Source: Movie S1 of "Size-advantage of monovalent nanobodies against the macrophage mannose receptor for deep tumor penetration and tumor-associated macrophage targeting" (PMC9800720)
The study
The authors use intravital microscopy in anaesthetised mice to follow small antibody fragments (nanobodies, Nbs) that bind the macrophage mannose receptor (MMR, CD206). They compare one-binding-site (monovalent) and two-binding-site (bivalent) forms in liver, healthy muscle and tumour.

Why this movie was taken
It is the liver recording for the monovalent Nb given alone, without prior unlabelled bivalent Nb. The surgically exposed liver of a healthy mouse (C57BL/6 background) is filmed by confocal microscopy, 20x objective. FITC-dextran, injected into the blood, marks the vessels (green). Cy5-labelled monovalent anti-MMR Nb (2 nmol) is injected intravenously about 20 s after filming starts; it is taken to be the red channel, as the paper does not state the display colours. Single panel. Z-stacks were acquired about every 4.7 s; the printed clock (min:s) runs from 00:00 to 23:25. Scale bar 100 µm. Breathing and heartbeat can move the tissue.

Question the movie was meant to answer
Where is the injected Nb signal in the liver, and how does it change over time?

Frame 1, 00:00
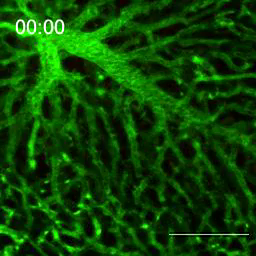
The liver's sinusoids carry blood between plates of hepatocytes, from portal vessels to a central venule. Here dextran-filled sinusoids converge directly on a branched trunk roughly 30 µm wide, which is probably a central venule. They run fairly straight near it and form a more interconnected mesh farther away, probably toward the portal side, though flow direction can't be read from one frame. The unlabelled spaces between them are hepatocyte cords.

Sinusoids are lined by fenestrated endothelial cells without a conventional basement membrane, with Kupffer cells lodged in the lumen. Other work shows that mouse sinusoidal endothelium carries abundant MMR, an endocytic receptor that clears mannose-rich glycoproteins and collagen fragments; its level on mouse Kupffer cells is less settled. A roughly 15 kDa monovalent Nb should reach these walls within seconds, while unbound Nb is filtered by the kidney. The experiment therefore asks whether MMR captures the Nb from passing blood, where, and for how long.

At this point the liver is perfused but has not yet received Nb: dextran fills the vessels, and the Cy5 channel shows only faint background. Bright dextran spots, densest in the distant mesh, may be scavenger cells already taking up the tracer, since MMR and other receptors can bind dextran, or simply slow-moving plasma.

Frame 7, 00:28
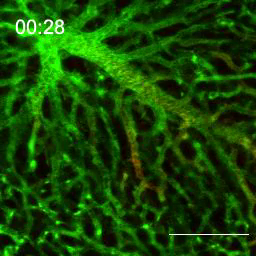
The Nb has reached the liver, and its first pass is patchy. It was absent at 00:23, but by 00:28 it fills a few sinusoids while their neighbours still carry only dextran. Such unevenness fits differences in path length and flow speed between sinusoids. Blood from the hepatic artery may also deliver the Nb before portal blood, which must first cross the gut or spleen.

The Nb is strongest in a sinusoid segment well away from the trunk and weaker toward it. Within the trunk, it mixes with dextran along the tapering arm but barely reaches the wide junction. A portal inlet would probably load from its wide end first, so this supports a draining central venule. Much of the distant mesh still lacks Nb, so it isn't uniformly the upstream side; it may be slower or fed separately.

Signal across the trunk's lumen suggests Nb travelling in plasma. Capture by MMR on sinusoid walls may have begun, but only retention after the bolus passes would show it.

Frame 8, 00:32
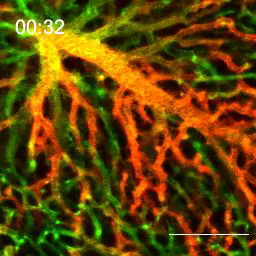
The Nb bolus is now sweeping through the lobule and draining into the trunk. Within about 4 s, Nb has filled many sinusoids and spread through both trunk arms to the wide junction. Several upper sinusoids carry strong Nb at their far ends but still mostly dextran near the trunk, as expected of blood flowing inward, which strengthens the central venule reading. The junction looks richer in dextran than the tapering arm, but its dextran was already brighter and the Nb signal there is at the top of the display range, so dilution by tributaries still free of Nb can't be read from it.

If this is the outflow, part of the dose has crossed the sinusoids uncaptured on its first pass. Nb spans whole lumens, so plasma Nb would mask any binding to MMR on the walls, while hepatocyte cords stay largely dark.

Filling remains uneven: some sinusoids beside loaded ones, and much of the distant mesh, still hold mainly dextran. Slower flow, brief stalling or later-arriving portal blood could each explain this.

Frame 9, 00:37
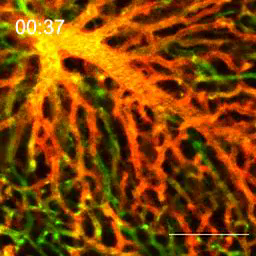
The Nb has now reached most of the lobule in view, as the slower sinusoids catch up with those that filled first. The upper sinusoids, which carried Nb only at their far ends, now carry it right to the trunk. The trunk already held Nb while their near segments held mainly dextran, so they were probably filled from upstream, further supporting a central venule. The front crossed several tens of micrometres in one interval, ordinary for sinusoidal flow.

A few sinusoids beside loaded ones still hold mostly dextran, as does part of the distant mesh. Since their neighbours filled within seconds, these paths are probably stalled or very slow, rather than lacking MMR.

Sinusoids look richer in Nb relative to dextran than the trunk, but this is not yet evidence of MMR binding or of Nb entering the space of Disse through endothelial fenestrae: the trunk's Nb signal is saturated, so its true Nb content is hidden. Hepatocyte cords remain mostly dark.

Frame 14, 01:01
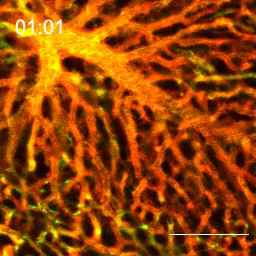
The last poorly supplied sinusoids are now receiving Nb, so nearly the whole lobule in view is exposed to it. One dextran-only sinusoid below the trunk filled within about 10 s: Nb appeared first at its end nearer the trunk, beside a cross-connection with a loaded neighbour, then farther out. Blood can therefore apparently detour locally away from the venule, even if overall flow is inward. Other sinusoids and the distant mesh gained Nb gradually, as expected of slow flow or mixing. This supports the earlier view that poor perfusion, rather than missing MMR, caused the delay.

The small dextran-bright spots in the distant mesh stay put while plasma around them gains Nb. That favours dextran held by cells, possibly Kupffer or endothelial cells, over slow plasma.

The trunk still carries strong Nb, consistent with Nb still circulating, and sinusoid lumens remain filled. Binding to MMR on the walls can't yet be separated from plasma signal.

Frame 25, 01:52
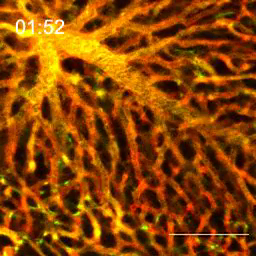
Circulating Nb is beginning to fall relative to dextran, while the sinusoids hold on to more of it. The trunk has shifted gradually toward dextran since 01:01. Many sinusoids have shifted that way too, but less, and parts of the network below the trunk's tapering arm remain strongly Nb-rich. This is the contrast expected if MMR on endothelial cells is starting to retain Nb while kidney filtration and spread into tissues remove the free form. Lumens still carry plasma Nb, however, and Nb in the space of Disse could give the same picture, so binding isn't yet proven.

The last dextran-rich sinusoids beside the trunk and in the distant mesh have also gained Nb, further supporting slow delivery. One arched sinusoid at the mesh border filled more strongly from about 01:10 to 01:43, then faded. Dextran in the trunk and across the whole field rose and fell around the same time, peaking near 01:19, so slow tissue movement through focus explains this better than a local flow event. The dextran-bright spots persist; their Nb signal is no weaker than that of neighbouring sinusoids, although some of it may spill in from them.

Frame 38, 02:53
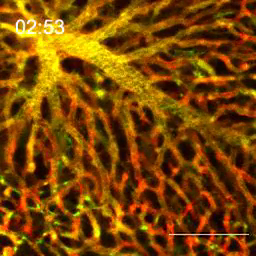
Nb is leaving the blood faster than it is leaving the sinusoids, so the contrast seen at 01:52 has widened. The trunk drifts toward dextran, as expected if the kidney filters free Nb while the larger dextran stays in plasma. Many sinusoids farther out, especially in the network below the tapering arm, remain Nb-rich. Plasma alone should have shifted everywhere in parallel, so the Nb is probably being held along these sinusoids, most simply by MMR on endothelial cells. Slow washout from the space of Disse remains possible, because wall and lumen aren't clearly separated.

Retention looks graded along the flow path: several upper sinusoids are dextran-rich near the trunk and Nb-rich farther out. Upstream cells may capture Nb first, MMR may vary along the lobule, or wider channels near the outflow may simply contribute more plasma signal.

The fixed dextran-bright spots are losing Nb signal at about the same pace as neighbouring sinusoids. They therefore don't concentrate Nb more than the ordinary sinusoid lining, but they can't be said to exclude it either.

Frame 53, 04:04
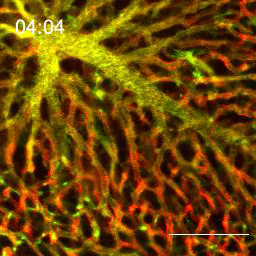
Free Nb continues to clear from the blood while the sinusoids keep theirs, now more than three minutes after it arrived. The trunk shifts from an Nb-rich mix to a roughly even one, as do the upper sinusoids near it, whereas the network below and farther out stays strongly Nb-rich. Ongoing kidney filtration with MMR holding Nb on sinusoidal endothelium fits this best. The trunk shows no continuous Nb-rich rim, so its wall probably captures little, consistent with MMR being concentrated on sinusoidal endothelium in other work. Slow washout from the space of Disse is less attractive as free Nb falls but isn't excluded, since wall and lumen still aren't resolved.

Among the upper sinusoids, a branched dextran-rich structure brightens, mostly after 03:40, without matching Nb gain. It has two parts: a clump that was already dextran-bright before Nb arrived, and an adjoining slender stretch of sinusoid that has just filled. The clump may be a Kupffer or endothelial cell holding dextran, or a stalled pocket; the stretch that fills so quickly is more likely a channel gaining plasma or drifting into focus.

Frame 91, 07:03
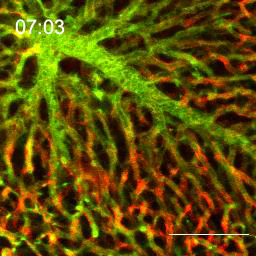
The blood has lost more than half of its free Nb, while the outer sinusoids hold much of theirs about 6.5 minutes after arrival. The trunk shifts smoothly from an even mix to a dextran-dominated signal, with no sudden step, as expected of continuing kidney filtration. The adjoining sinusoid ends follow, but the outer network stays Nb-rich. If this Nb were merely lingering in the space of Disse, it should be draining into plasma at much the same pace as plasma Nb falls. Its persistence therefore favours binding to MMR on endothelial cells, probably with internalisation, although rebinding along the wall could also slow its escape.

Below the trunk's shorter arm, a channel becomes clearly dextran-rich from about 06:01, between sinusoids that keep their Nb. The field is slowly changing in depth as well as brightness, so focal drift probably brought this wider, plasma-filled outflow path into view. A small Nb-rich patch persists beside the trunk junction, so retention isn't confined to distant sinusoids.

Of the branched dextran-rich structure noted at 04:04, the slender stretch had faded by 04:32, as a transiently filled or drifting channel would. The clump beside it stays dextran-bright in the same place, so dextran held by a scavenger cell or a stalled pocket remains possible there.

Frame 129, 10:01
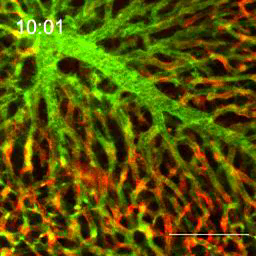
The blood's remaining free Nb keeps dwindling, now more slowly, while the outer sinusoids hold theirs almost ten minutes after arrival. The trunk is strongly dextran-dominated but not yet free of Nb: about a third of its early signal remains, and since that early signal was saturated the true share is lower. Sinusoids within about 20 µm of the trunk keep a similar third, as if they held little beyond plasma Nb, whereas those more than 90 µm away keep over half. There, the same Nb-rich segments persist in place beside dextran-rich lumens. A monovalent Nb has only one grip on its target, so such retention probably reflects slow dissociation, rebinding to dense MMR along the endothelium, or endocytosis with the receptor. This view can't separate these. The hepatocyte cords show no clear Nb gain; one diffuse Nb-rich patch at the border of the distant mesh, about 30 µm across, is probably sinusoids lying out of focus.

One short segment below the trunk stays bright for both tracers while neighbouring channels shift toward dextran. It was dextran-bright before Nb arrived, so a slow or stalled channel, or a cell that has taken up both, are both possible.

In the distant mesh, some dextran-bright spots dim or change shape, mainly after 09:00, so not all need be stable dextran-laden cells; flow or focal drift may explain some.

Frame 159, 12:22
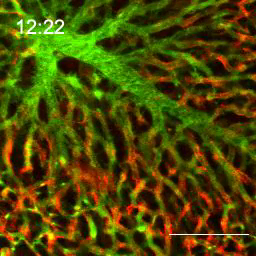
The sinusoids keep their Nb through a marked change in the view, which says more about focus than about blood. A sinusoid below the trunk fills more strongly with dextran from about 11:12 to 11:59. Then, by 12:22, dextran falls in that sinusoid, its neighbours and much of the trunk, most clearly along the tapering arm. In the mid-trunk, dextran and the remaining plasma Nb drop together by about a fifth, so their proportion doesn't change, as expected if less lumen lies in the imaged depth rather than if either tracer left the blood. Nb-rich segments stay in place and lose only about 5%.

The drop is too abrupt for gradual clearance. It reverses a slow drift: side channels that had become sharp below the trunk vanish, and the vessel pattern returns toward that of the first minutes. A focal shift is therefore the best explanation, and red-cell or flow changes aren't needed. The different behaviour of segments and trunk still fits Nb held at or inside the endothelium, most simply through MMR, but this isn't an independent test of it.

A compact dextran-bright spot below the trunk persists as the channel around it dims, suggesting dextran in a cell or stalled pocket. The segment bright for both tracers also persists.

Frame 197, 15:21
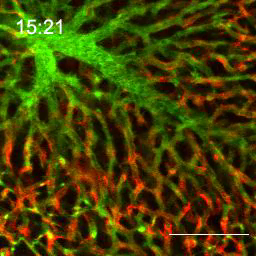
The sinusoidal lining still holds its Nb signal about 15 minutes after injection. The same Nb-rich segments stay in place in the outer network and distant mesh, some a little dimmer, while the trunk is down to about 15% of its early signal. With so little free Nb left in plasma to replace what dissociates, stable binding or uptake is more likely than passive lingering. In rat liver endothelial cells, ligand bound to MMR is internalised with a half-time near 10 s and the receptor recycles quickly (PMC8542980), so much of the Nb is probably inside endosomes by now. Cy5 reports the dye, however, so partly degraded Nb would look the same.

The trunk's tapering arm gradually dims and loses its outline, whereas the shorter arm only fluctuates around a steady level. Systemic dextran clearance should dim both, so a slow change of focus is likelier.

The compact dextran-bright spot below the trunk persists, still favouring a cell or stalled pocket. An elongated one in the distant mesh covers less area, but its core stays as bright, so its dextran hasn't been lost.

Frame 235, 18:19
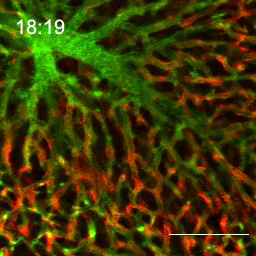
The retained Nb has reached a near-plateau: almost 18 minutes after injection, the same segments of sinusoid lining hold it, losing only about 4% over these three minutes. A single-grip Nb leaving a surface receptor freely into cleared plasma should keep fading, so rebinding or an endosomal pool, with MMR as the likely captor, remains the best reading. Bleaching seems modest at most.

The lobular gradient also persists, with Nb sparse in the sinusoid ends nearest the trunk and richer farther out. Plasma Nb in the trunk is down to about a tenth of its early signal, so plasma no longer explains this; first capture upstream or uneven MMR activity might. In other work, staining shows MMR uniformly along mouse sinusoids, although its uptake activity can become higher near the portal side after interleukin-1β (PMC8542980). That leans toward capture upstream, without settling it.

Dextran in the lower end of the shorter arm rises and falls without a lasting trend, as expected of variable flow or focus, and the tapering arm stays faint. The compact dextran-bright spot below the trunk still shows no clear Nb gain.

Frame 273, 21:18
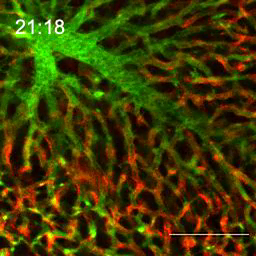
The sinusoid lining still holds its Nb almost 21 minutes after injection, with no clear further loss over these three minutes. The same Nb-rich segments persist in the outer network and distant mesh, so the plateau seen at 18:19 continues. MMR-bound or internalised Nb remains the likeliest source, though the movie can't show how much is still intact or at the cell surface.

The trunk's tapering arm, faint at 18:19, brightens and dims several times and is now somewhat brighter and better outlined, while a short dextran-filled branch near its far end comes and goes. These swings repeat about every 67 s, across both trunk arms and the wider field at once, and the weaker Nb signal follows them slightly. A rhythm shared by the whole field and both tracers fits tissue moving in and out of focus, perhaps with breathing, better than changing flow in one vessel. The arm's earlier dimming was therefore not a lasting loss of dextran.

The compact dextran-bright spot below the trunk stays put without clear Nb gain, still consistent with a scavenger cell or stalled plasma pocket.

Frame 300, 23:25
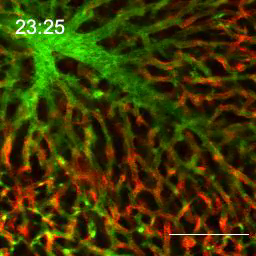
The sinusoid lining still holds its Nb at the end of the recording, about 23 minutes after arrival, and the same outer-network and distant-mesh segments show no clear further loss. From about 22:24, one sinusoid below the trunk stays richer in dextran with almost no matching Nb rise, so its plasma filling changes while its Nb doesn't. The tapering arm dims slightly and the branch near its far end reappears, within the range of the earlier swings, which fits focus rather than vessel loss. The compact dextran-bright spot persists.

Overall, Nb swept through with the blood and then fell in the trunk to about a third of its early signal by 10:01 and under a tenth by the end. Sinusoids close to the trunk fell almost as far, while those more than 90 µm away still keep about 40%. MMR-mediated capture, mostly by endothelium and probably followed by internalisation, explains this best. This movie alone can't prove it, and Kupffer cells may contribute. However, in the same paper's liver recording after unlabelled bivalent Nb, the sinusoids lose their Nb with the plasma and end at about 17% even far from the outflow trunk, so most of the retention here depends on a site that the blocker occupies.

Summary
Liver sinusoids bring blood past fenestrated endothelial cells, whose scavenger receptors, including MMR in other work, can remove ligands from plasma. Here dextran-filled sinusoids converge on a trunk, probably a central venule (00:00). Nb arrived between 00:23 and 00:28, first in a few sinusoids. It swept inward and into the trunk by 00:32, and reached nearly the whole lobule in view by 01:01, as slow paths caught up.

From about 01:52, blood and sinusoids diverged. The trunk lost Nb, probably through kidney filtration and spread into tissues: it was dextran-dominated by 07:03, kept about a third of its early signal at 10:01, about 15% at 15:21 and under a tenth at 23:25. Because the early trunk signal was saturated, true clearance was greater. Outer sinusoids kept theirs in the same segments, with some dimming up to 15:21 and little clear loss from about 18:19 to 23:25. Binding to endothelial MMR, probably followed by internalisation, explains this best. Hepatocyte cords stayed mostly dark. The abrupt dextran drop at about 12:13 and the later swings, about 67 s apart, mostly reflect focus rather than blood flow.

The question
The movie answers location and timing clearly at tissue level, but cell and receptor only partly. Nb is first in flowing blood, filling sinusoids and trunk (01:01). By 04:04 it is fading from the trunk while persisting along sinusoids, and at 15:21 and 23:25 it remains in sinusoid segments, mostly away from the trunk, with little in the trunk's blood. The signal is therefore a declining plasma phase overlapping a lasting sinusoidal retention. The same paper's recording after unlabelled bivalent Nb supplies the missing comparison: there, sinusoids fade with the plasma and keep about 17% of their early signal, against about 40% in the outer sinusoids here. Each is one recording, but this supports an anti-MMR-blockable site. A separate mouse study also found that excess unlabelled anti-MMR Nb cut liver uptake more than twofold (PMC6340911). Wall, lumen and space of Disse aren't resolved, and no cell marker is present, so Kupffer cells may contribute. Cy5 can't show that Nb is intact.

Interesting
First, retained Nb is sparse near the trunk and richer farther out: at the end, sinusoids within 20 µm keep about 16% of their early signal and those beyond 90 µm about 40%. The gradient is almost absent in the blocked recording, so it belongs to the retained Nb and not to plasma. Its cause is open. Staining in other work finds MMR uniform along mouse sinusoids, though its activity can be zoned (PMC8542980), so first capture upstream is a good candidate. MMR staining with zonation markers, plus a saturating dose, would separate them: a supply limit should flatten the gradient.

Second, late Nb is patchy, with bright segments roughly 10–20 µm long and a rounded cluster in the outer mesh (23:25). These could be endosome-rich endothelial cell bodies or Kupffer cells; I can't tell which. Endothelial (stabilin-2), Kupffer (CLEC4F) and endosome markers, or Kupffer depletion, would test this.

Third, dextran-bright spots, present before Nb, mostly stay put; one below the trunk persists to 23:25. As a group their Nb rises and falls much like that of neighbouring sinusoids, so they neither concentrate nor clearly exclude it. Some may be scavenger cells holding dextran, but stalled plasma remains possible, so confidence is low. Kupffer labelling, and checking whether the spots survive a flush of the vessels, would help.

